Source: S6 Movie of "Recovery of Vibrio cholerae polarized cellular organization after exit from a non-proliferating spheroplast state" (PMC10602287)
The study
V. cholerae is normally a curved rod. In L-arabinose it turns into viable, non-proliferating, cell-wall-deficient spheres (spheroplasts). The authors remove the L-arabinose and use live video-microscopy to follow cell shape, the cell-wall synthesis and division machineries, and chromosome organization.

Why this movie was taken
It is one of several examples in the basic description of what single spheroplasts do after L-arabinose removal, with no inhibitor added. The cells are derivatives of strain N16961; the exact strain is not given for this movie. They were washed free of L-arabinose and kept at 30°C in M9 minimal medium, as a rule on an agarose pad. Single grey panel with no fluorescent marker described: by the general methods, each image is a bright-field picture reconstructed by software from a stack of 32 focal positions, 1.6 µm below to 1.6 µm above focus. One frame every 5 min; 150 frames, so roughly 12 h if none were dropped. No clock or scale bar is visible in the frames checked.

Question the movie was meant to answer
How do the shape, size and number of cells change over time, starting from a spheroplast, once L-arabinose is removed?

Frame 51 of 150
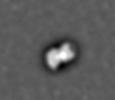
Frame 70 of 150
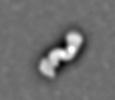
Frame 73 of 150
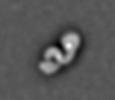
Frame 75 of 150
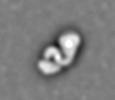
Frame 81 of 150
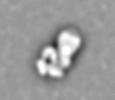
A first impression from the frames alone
The refractile material may have split, with a second, weaker deposit following its own lineage. Seen: the single spot has a tail toward the waist at frame 51. A separate small spot is present at frame 56, is distinct at frames 64-70, and lies in the arch's inner limb at frames 73-77. A bead occupies the tip of that limb at frames 84-100, becomes an elongated patch by frames 103-113, and a compact bright vertex is present in the same central area at frames 120-137. Inference: these may be one inherited object, a fragment pinched from the main deposit as the tube formed. That would contradict the summary's claim that the material is never divided. Weak point: the patch is not conspicuously bright at frames 107-115, so the early spot, the bead and the late vertex could be unrelated (tube-bend lensing, an upright cell, cell overlap).

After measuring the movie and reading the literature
A second bright spot, but no traceable lineage
In one cell-wall-less cholera bacterium with a very bright internal spot, a weaker second bright point is seen as a tube grows, but it fades to ordinary cell brightness and cannot be followed into the later colony.

The tests that would settle this, separate focal planes and a composition marker, cannot be run: each published image merges 32 planes. What follows is about one cell in one movie.

A spheroplast of V. cholerae carries one strongly bright internal spot while it grows a tube and returns to rod shape. The first reader proposed that a second, weaker deposit splits off and follows its own lineage. Part of the sighting is real; the lineage is not supported.

The early part is seen. A maximum separate from the main spot is resolved at frame 56, in 5 of 7 frames from 62 to 68, and in the limb beside the arch at 72-76. It reaches 1.4-1.9 times typical cell brightness, with the main spot usually above 2. Frames 69-71 are clipped. Weak second lobes are present at 7-11 and 49, before the tube exists, so the tube need not have created it.

The chain then breaks. Relative to the arch crest, the point falls from 1.37 at frame 76 to 1.17 at 80 and 0.90 at 84. In 17 of 18 frames from 84 to 101 the bead is no brighter than the arch, while the main spot stays 1.6-2.7. It sits at a limb tip and lengthens at 103-106; I infer a cell end or tilted cell. At 103-113 nothing there stands out. The late vertex is bright at 119-120, weak at 121-122, bright at 124, weak at 125 and bright at 128-130, and it changes place among cell junctions. Overlapping cells would suit this.

Some results go against me. The second point outshines the arch in 6 of 6 frames at 72-77; the vertex is the second-brightest maximum throughout 126-136; the main spot's excess falls from 30 to 19 before the second point separates, as a loss might. A small real body in the tube stays possible, about 40%.

S1 has no bright spot in its spheroplast, yet its crowded colony reaches 2.29-2.45 times the median maximum, edge cells included. So late bright points alone do not show a deposit.

Among 5 other movies, one, S8, offers a lead: one spot elongates, gives two maxima at 72-73, and two spots lie in separate daughters at 82-83. Clipping breaks that track. S9 has two late points, untraced, and S4 two kept in the parent body.

In the parts read and searched, the source paper does not discuss these spots, though Fig 1C shows one. Abstract searches found aggregate inheritance elsewhere, nothing matching.

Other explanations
1. One fragment split off and inherited down its own lineage (about 10%). For: plausible position continuity at 62-101; a late vertex in the same area; the main spot's normalised excess falls from 30 (frames 1-26) to 19 (47-55), as loss of material would predict. Against: excess brightness is absent from about 81-84 to about 113, roughly 30 frames or 2.5 h; second lobes precede the tube; the main spot does not fall when the second maximum separates (18.9 at 47-55, 21.1 at 56-61, 22.3 at 62-68), and reshaping could explain the earlier fall.
2. A true second small inclusion, present early or pinched off, that enters the tube and is then hidden, diluted or dissolved (about 30%). For: lobes at 7-11, maximum at 62-76. Against: not visible continuously; composition unknown.
3. Noise, compression or repeated frames for 62-76 (under 5%): no repeated frames (minimum difference 1.01) and it recurs over frames. Clipping does exaggerate 69-71.
4. Expelled periplasmic vesicle (under 3%): in S1 the vesicle is translucent or dark in bright field, not bright.

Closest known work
Nearest paper opened: PMC10602287, the source. Same cells and movie; it does not discuss bright spots or their inheritance in the parts read or searched.
Abstract only: PMC4061010, fission yeast, Hsp104-labelled aggregates, fusion favours one-sided inheritance; same theme, different organism and labelled. PMC2957392, E. coli aggregates of an overproduced labelled protein with mobile IbpA foci. PMC3368840, Listeria L-form intracellular vesicles as reproductive elements, a different structure.
PMC2268587, tried from memory as a paper on aggregate inheritance, could not be opened and is not evidence.
Left as possibly new: partition of a refractile body during spheroplast reversion, unproven. Title/abstract searches found no such report, a limited search.

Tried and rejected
Nearest-blob tracking of the bead after frame 96: jumped between cells. Summed excess of the main spot as a conservation test: falls 30 to 19 then rises to 49 as cells thin, because its normalisation drifts; not decisive. Second-brightest/median ratio across movies: S1, without a spheroplast spot, has second-maximum ratios of 1.65 median and 2.29 maximum in crowded frames, against 1.78 and 2.42 in S6. S6 is slightly higher, which goes against my reading, but the overlap means the statistic cannot identify an inclusion. These counts include bright colony-edge cells, so they are not a clean control for an interior vertex.

